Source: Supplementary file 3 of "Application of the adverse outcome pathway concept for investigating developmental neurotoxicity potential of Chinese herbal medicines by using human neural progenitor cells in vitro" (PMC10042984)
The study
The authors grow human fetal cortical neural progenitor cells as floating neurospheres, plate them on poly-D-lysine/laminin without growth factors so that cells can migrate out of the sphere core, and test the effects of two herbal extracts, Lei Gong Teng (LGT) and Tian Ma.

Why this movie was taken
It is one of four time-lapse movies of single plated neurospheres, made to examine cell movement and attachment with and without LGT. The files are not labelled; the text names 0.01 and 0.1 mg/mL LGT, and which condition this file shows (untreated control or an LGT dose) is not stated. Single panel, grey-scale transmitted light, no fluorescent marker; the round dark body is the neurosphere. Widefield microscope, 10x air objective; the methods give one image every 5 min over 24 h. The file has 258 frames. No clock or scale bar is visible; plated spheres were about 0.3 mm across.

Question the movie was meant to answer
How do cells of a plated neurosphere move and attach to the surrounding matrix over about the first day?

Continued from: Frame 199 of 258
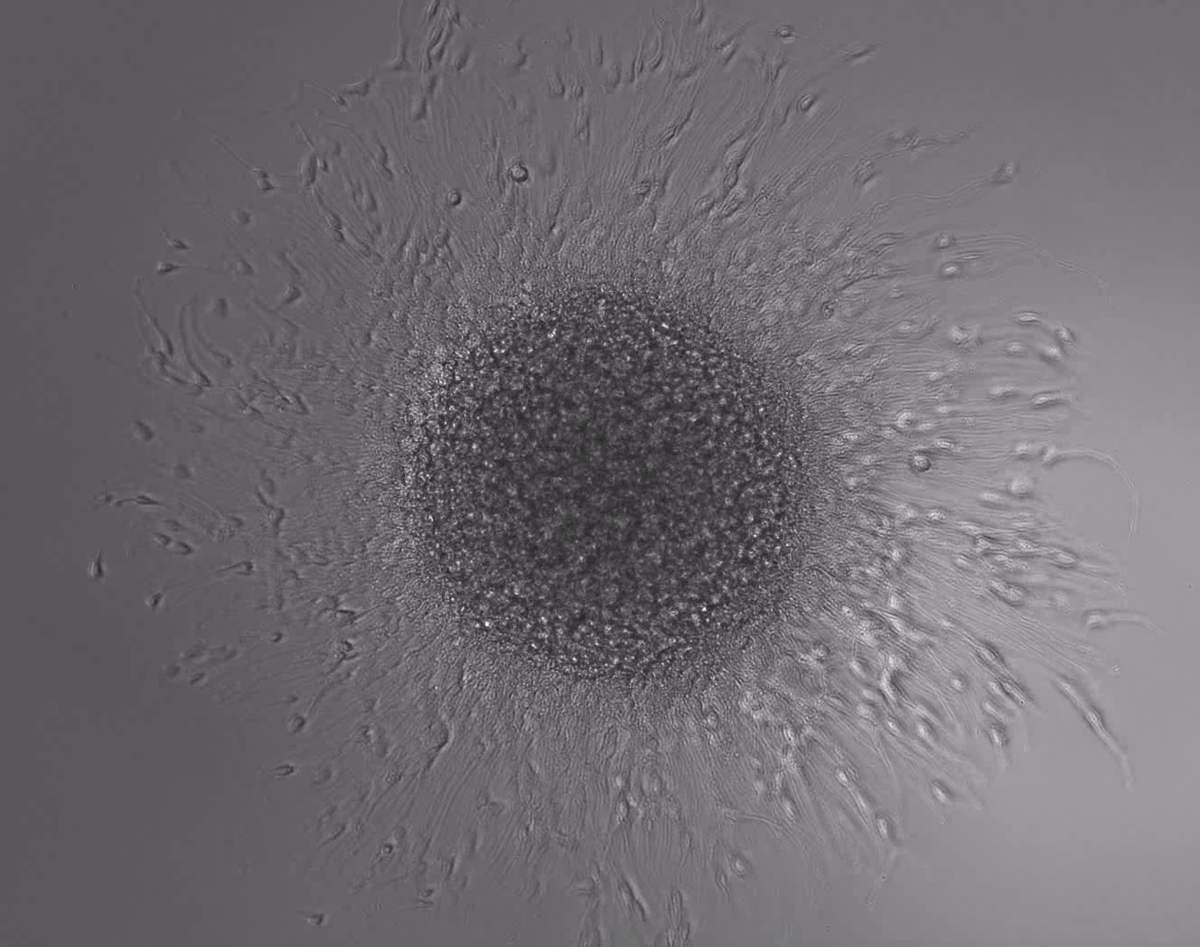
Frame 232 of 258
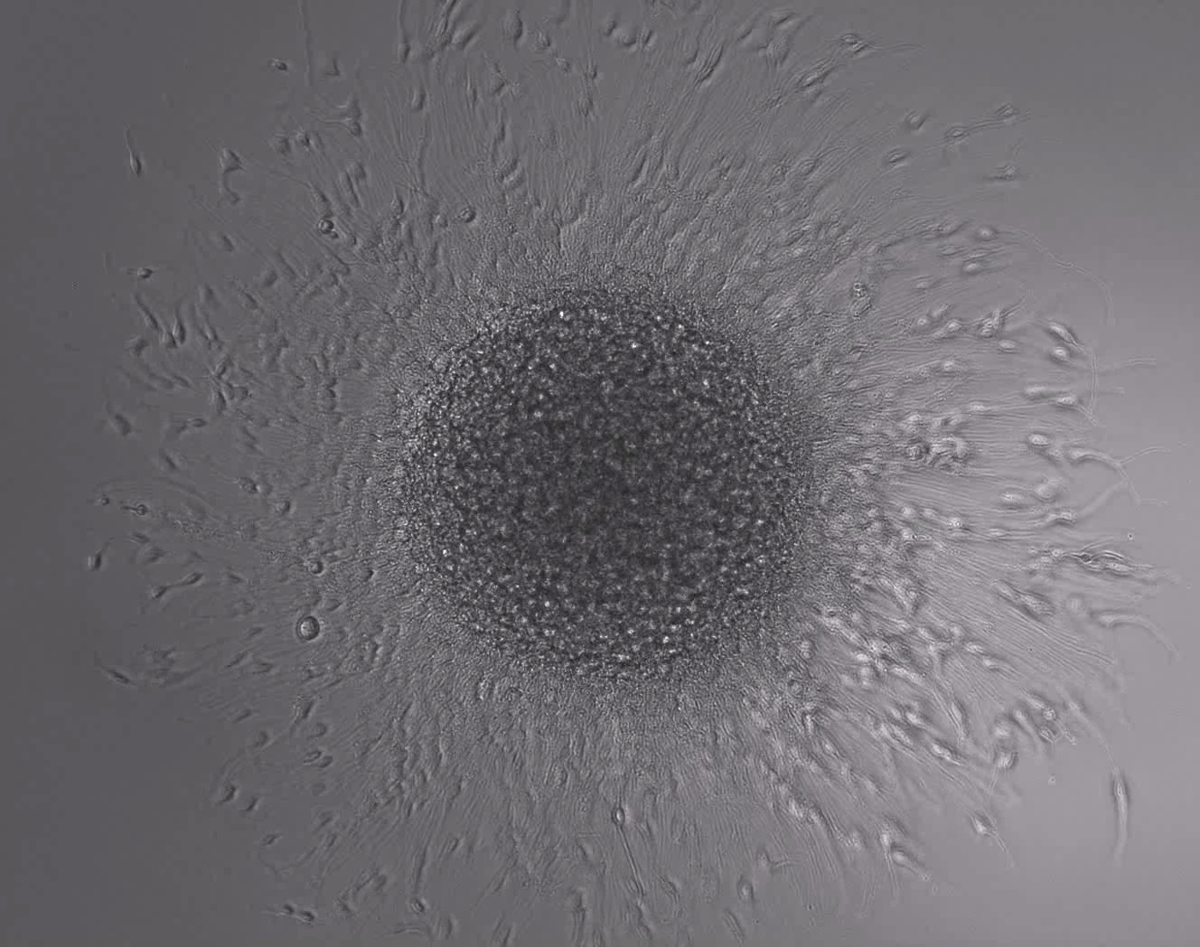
Progenitors in the halo keep dividing, and several now complete the sequence in view. To the lower right, a cell was round for about 40 min, split into a pair at about frame 211, and the two halves stretched out along the radial fibres within the next half hour. Right of the sphere, a cell that had rounded up became a pair at about frame 209 before crowding hid its daughters. The slow round cell above the sphere turned lumpy at about frame 201 and gave way to elongated bodies, which favours a late division over lasting loss of grip. Another at the upper right stayed round and still for nearly an hour, then became lumpy and was lost from view. At the lower left, one has been round for over an hour and is unresolved.

Pioneers still differ. The isolated lower-right cell travelled about 60 µm, turning partly sideways around the sphere. At the upper left, an outermost cell ran some 75-80 µm beyond its neighbours, well clear of the radial fibres, while one at the far left stayed put, perhaps firmly anchored or weakly polarised. Right of the sphere, new processes extend past the earlier front, so protrusion has resumed there. The core keeps its width, so cohesion still holds most cells.

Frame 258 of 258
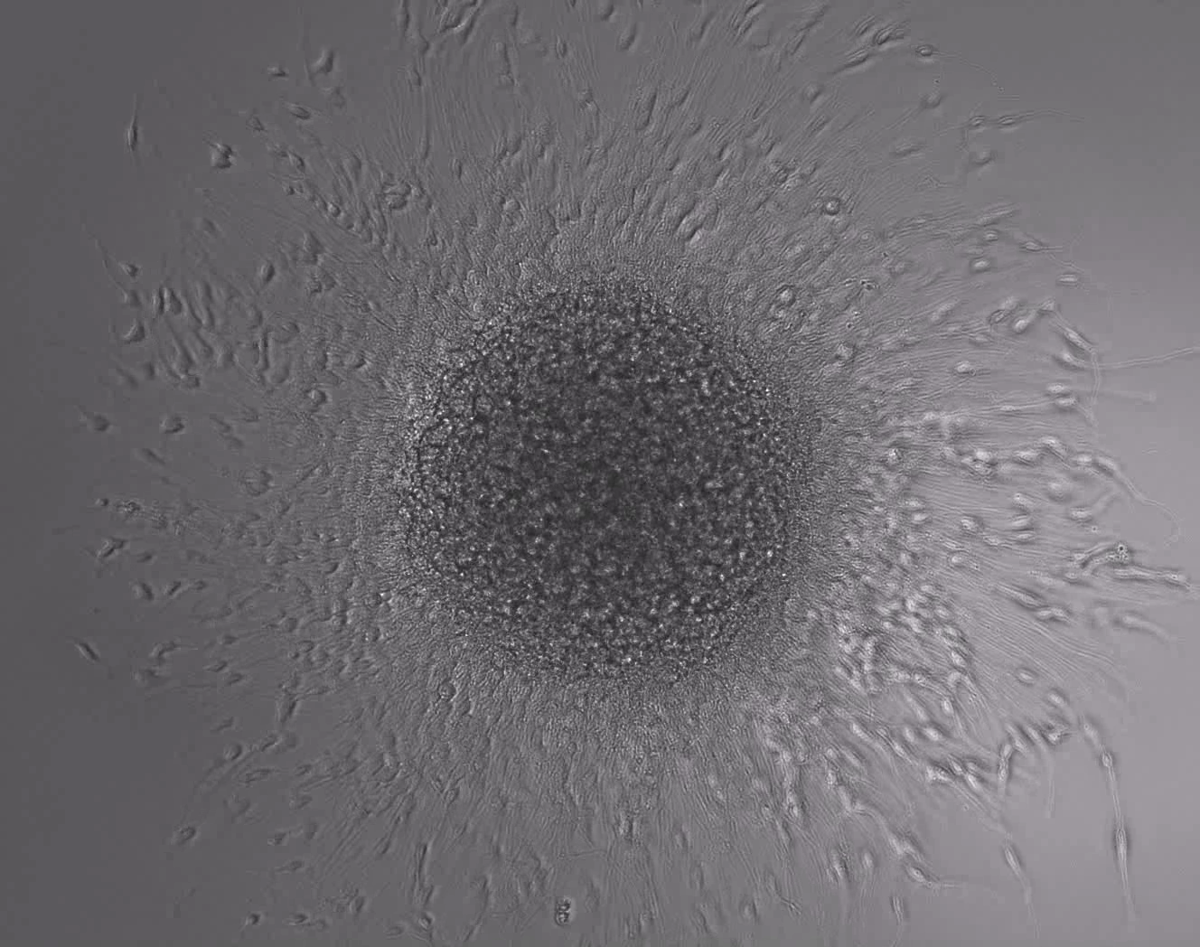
The progenitors are still dividing in the halo, out to its front. Near the right front, an elongated cell rounded up, stayed round for about 40 min, became a closely apposed pair at frame 244, and had given way to elongated bodies about 25 min later, fitting mitosis and respreading. Below the sphere, a cell that had been round for about 45 min has just become a pair. Others remain ambiguous: the unresolved lower-left cell, after about two hours, turned lumpy and was lost from view without a clear pair. Right of the sphere, a round cell seen at almost the same place since well before this interval outlasted the cells that visibly split, so it may be losing grip, unless it is more than one cell in turn.

Migration is increasingly in file. Right of the sphere, bodies line up along a shared track, and at the lower right a follower trails the pioneer, which advanced about 45 µm, along one long curved process. Earlier cells' processes probably serve as guides. A right-hand process now reaches the field edge, while the outermost upper-left cell barely moved after its earlier run.

The core keeps its width, so after about 21 h adhesion and traction support broad outgrowth while cohesion retains the bulk. This movie alone does not reveal the LGT condition.

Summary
The progenitors leave the neurosphere by gripping the matrix and extending leading processes, then moving their cell bodies along them; integrins and actomyosin are the likely machinery, though the movie shows neither. At the start the sphere was already attached, with radial processes about 0.1 mm long and almost no emerged cell bodies. By about 2.75 h (taking 5 min per frame) spindle-shaped bodies were moving along these fibres, and by 5.5-8 h they filled much of the halo. Movement was stop-and-go, with bursts of 50-85 µm in about 1.5 h or less followed by pauses. Cells also divided in the halo: probably once at about 2.2 h, clearly at 7.3 h, and repeatedly from about 10 h to the end. From about 9-11 h some leading cells left the radial paths. By 21.4 h the outgrowth reached about one original sphere diameter beyond the first rim, some cells following one another in file. The dense core widened by roughly 11-13% (about 17% with its cellular fringe), mostly in the first 11 h, then held its width, so it flattened and shed cells while cohesion kept its bulk together.

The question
The movie answers this partly. It shows movement clearly: processes lead (frame 1), bodies follow (34-67), migration spreads all around (100-133), and later cells turn sideways or follow others (199-258). Attachment is less clear. The sphere had attached before filming, and grip is inferred from spreading, traction and sustained outgrowth, since adhesion sites are not visible. The final distance is a minimum because the outgrowth passes the field edges above and below. Cell types cannot be assigned without markers. The paper's other three movies give a scale: one (file 2) shows the same dense, even outgrowth; one (file 4) shows sparse, branched bundles; and in one (file 5) the sphere puts out a few short strands and then lets go and rounds up. This sphere therefore belongs with the vigorous pair, as an untreated or little-affected sphere would, but the files are unlabelled, so LGT's effect cannot be assigned from them.

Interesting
First, at least eight cells in the halo rounded up, typically for 40-75 min, and split into closely apposed pairs (first clearly at frame 89), several of which were seen to stretch out again. Progenitors therefore divide after leaving the sphere, which fits the Ki-67-positive, radial glia-like migrating cells found in a similar assay (PMC8915868). One jumped about 45 µm outward first, as dividing outer radial glia do (PMC7467727). I am very confident of division, but not of the cell type. Live nuclear labelling followed by HOPX and SOX2 staining would test both.

Second, cells at the left turned from radial to curved or sideways paths (frame 199), and one ran alone far beyond its neighbours (frames 199-232). Contact with neighbours or loss of fibre guidance could redirect them. The turning is clear but its cause is a guess; tracking cells at different plating densities or on aligned laminin could separate these causes.

Third, cells at the right lined up in file, some along long curved processes (frame 258), and processes of neighbouring cells met and joined (frame 133). Pioneers may supply guides for later cells. I am moderately confident; cutting a process by laser ahead of a follower, with nestin and doublecortin staining afterwards, would test guidance and identify the partners.

